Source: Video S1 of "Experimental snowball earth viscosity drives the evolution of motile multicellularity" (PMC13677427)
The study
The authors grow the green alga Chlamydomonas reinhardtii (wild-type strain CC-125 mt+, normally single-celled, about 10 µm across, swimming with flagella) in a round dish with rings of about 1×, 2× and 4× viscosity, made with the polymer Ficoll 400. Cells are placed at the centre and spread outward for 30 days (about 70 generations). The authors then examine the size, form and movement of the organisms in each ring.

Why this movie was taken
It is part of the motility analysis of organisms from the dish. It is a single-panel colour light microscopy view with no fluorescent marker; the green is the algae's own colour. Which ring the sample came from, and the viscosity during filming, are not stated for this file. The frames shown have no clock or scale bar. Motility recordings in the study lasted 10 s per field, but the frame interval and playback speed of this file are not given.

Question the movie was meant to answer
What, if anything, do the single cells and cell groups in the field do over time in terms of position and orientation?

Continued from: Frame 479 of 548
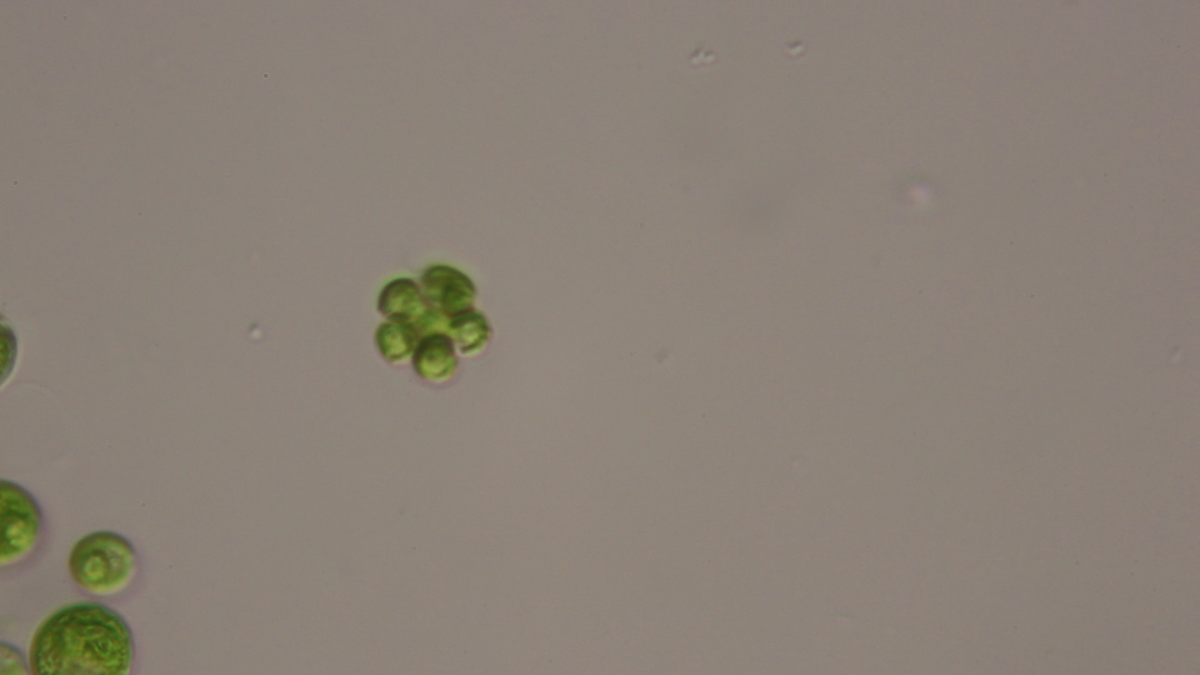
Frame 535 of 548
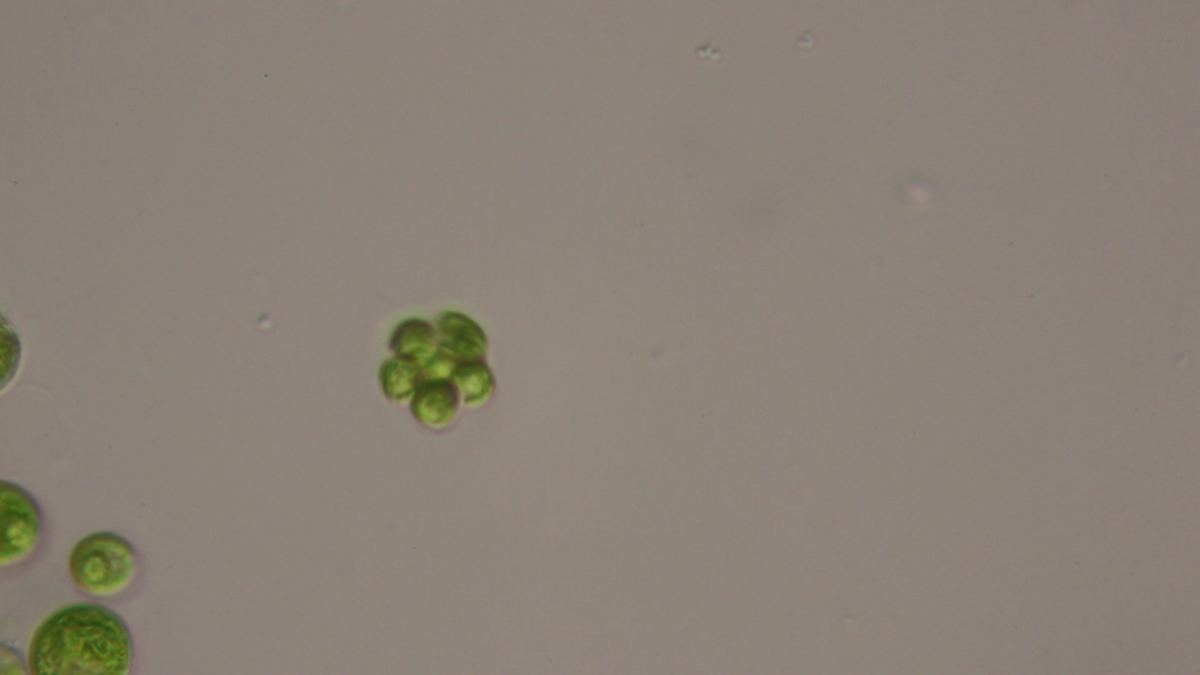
The cell group resumes rolling out of the plane and makes modest headway, ending about 40% of its width lower. It drops quickly, drifts sideways and back up, then descends unevenly, making most of its progress at the end. Twice the five-cell rosette closes into a compact mass and reopens. The large cell tips counterclockwise to the top, then returns clockwise to nearly its starting place, with a green centre again in view.

This looks like a wobble of one firm body, since the same neighbours reappear in the same order after each roll. Flagella around the cluster probably still nearly cancel, with small imbalances tilting it; one fine line shows only briefly on a flank at the start. The nearest speck shifts only about a tenth of the group's width, mostly upward, and the single cells hardly move, so flow does not explain the descent.

No cell has been seen leaving. If filming lasted about ten seconds, as elsewhere in the study, that is too brief to distinguish a lasting group from unhatched daughters.

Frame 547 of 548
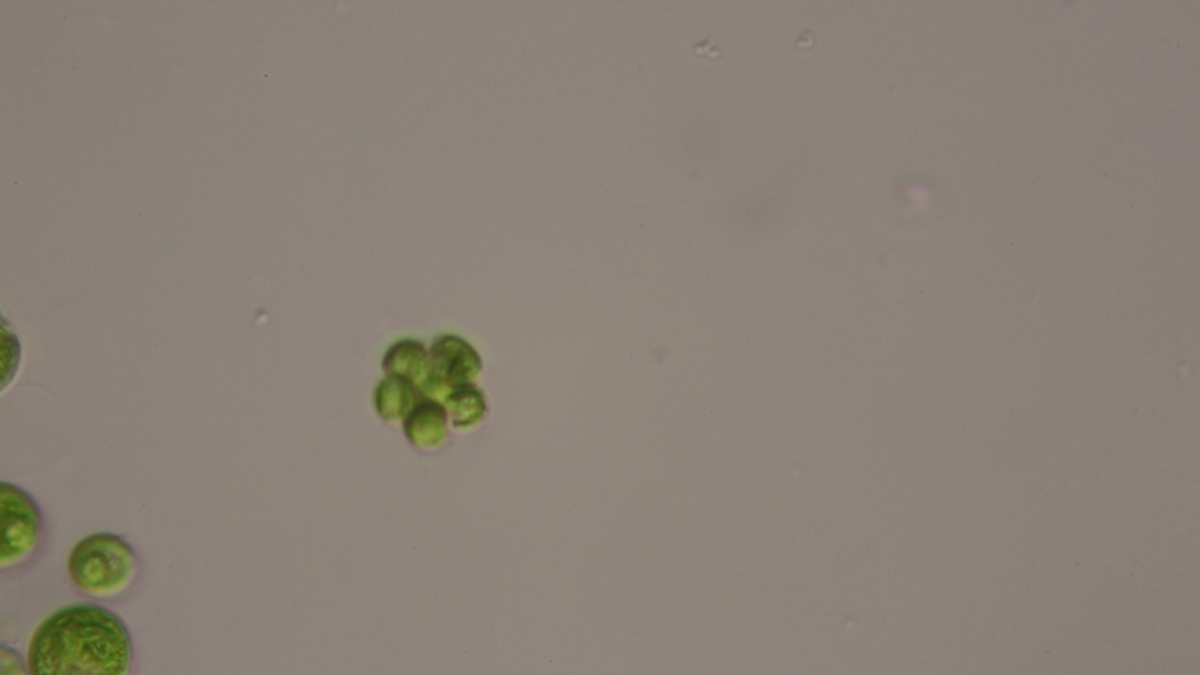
The cell group swims steadily with hardly any turning. It moves about a fifth of its width downward and slightly toward the still single cells, a little faster at first, keeping a nearly fixed pose. Its net pace is roughly twice that of the last, wobbling interval, so its flagella probably leave a small forward push while their torques nearly cancel. None is resolved. The nearest speck shifts slightly upward, against the group's course, so flow is not carrying it.

The five outer cells keep their order. A slight tilt changes the view of the centre, and the right-hand cell now shows a dark rim around a paler interior, perhaps its cup-shaped chloroplast.

Over the whole movie, the joined cells repeatedly travel, turn and hover as one body. Most single cells barely move: the small one makes a brief jump and then creeps beside the large cell, and one at the edge eases slowly into view. That supports self-propulsion by the group, probably without close coordination between its cells. What joins them, and whether they would later separate, remains open.

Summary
A firmly joined group of *Chlamydomonas* cells propels itself, probably with flagella on differently facing cells whose pushes partly add and partly cancel. No clock is shown, so times are frame numbers. From 1 to 105 the group tumbles, climbs away from the single cells and then turns sideways. From 105 to 237 it swims sideways and downward in surges and stalls while rolling. From 237 to 307 it mostly hovers as a rosette, climbs again by 335, arcs, then spins and wobbles (367 to 535) before a steady final advance. Its steps add up to nearly nine body widths, but it ends only a little over two widths from its start. Rolling raised the apparent count from four cells to at least six. No cell leaves. Fine lines on leading and trailing flanks swing and bend between frames, and two spread from one place at 241 to 251, so they are very probably flagella, though the stroke is too fast to follow here.

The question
The movie answers this clearly for the group: it repeatedly changes position and heading (1, 105, 185, 335, 547) and rotates both in-plane and out of it, including roughly 40 degrees counterclockwise in 29 to 51, at least 50 degrees clockwise in 195 to 221, and spinning with little travel in 385 to 395. Nearby specks mostly move less and in other directions, so flow does not explain it. For single cells the answer is partial. Most barely shift. The small one jumps about 40% of its diameter toward the large cell and rolls (404 to 409), then creeps on while a fine curved line, probably a flagellum, shows at its rim (412 to 425). A cell at the edge moves slowly into view after 300, by about a sixth of the largest cell's diameter. Whether these cells can swim freely, how fast the group moves and how viscosity matters are not answered.

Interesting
1. The cells bulge separately between deep clefts, with no loose common wall visible (237, 547). They may be held near their inner faces by matrix or incomplete division. Each is about half the largest single cell's diameter, so about eight would match its volume. In the study's recording of a descendant colony reproducing, single cells divide into clusters; one cluster moves off together and another comes apart, so both fates are possible. Moderate confidence that no loose wall surrounds them; low on the cause. Wall staining, electron microscopy, added hatching enzyme and long-term tracking would test this.

2. Speed and reorientation rise together only weakly: the group can spin without travelling (385 to 395), yet its bursts often come with a roll (401 to 409, 451 to 457). Flagella on one flank keep changing position while the group hovers (241 to 251). This suggests changing balance among poorly coordinated flagella rather than beating switching on and off. In *Chlamydomonas* that became multicellular under predation, flagella were active but the groups, enclosed in an outer wall, showed no significant directional movement [PMC5790280]; here the cells protrude freely and the group does travel. Moderate confidence in the pattern, low in the mechanism. High-speed imaging of labelled flagella, with flagella-less mutants as controls, would test it.

3. A faint ring persists beside the edge cells (1 to 547). It could be an empty mother wall, showing that some mothers do release daughters here. Low confidence; debris or an out-of-focus edge is possible. Wall staining and focusing through it would help.

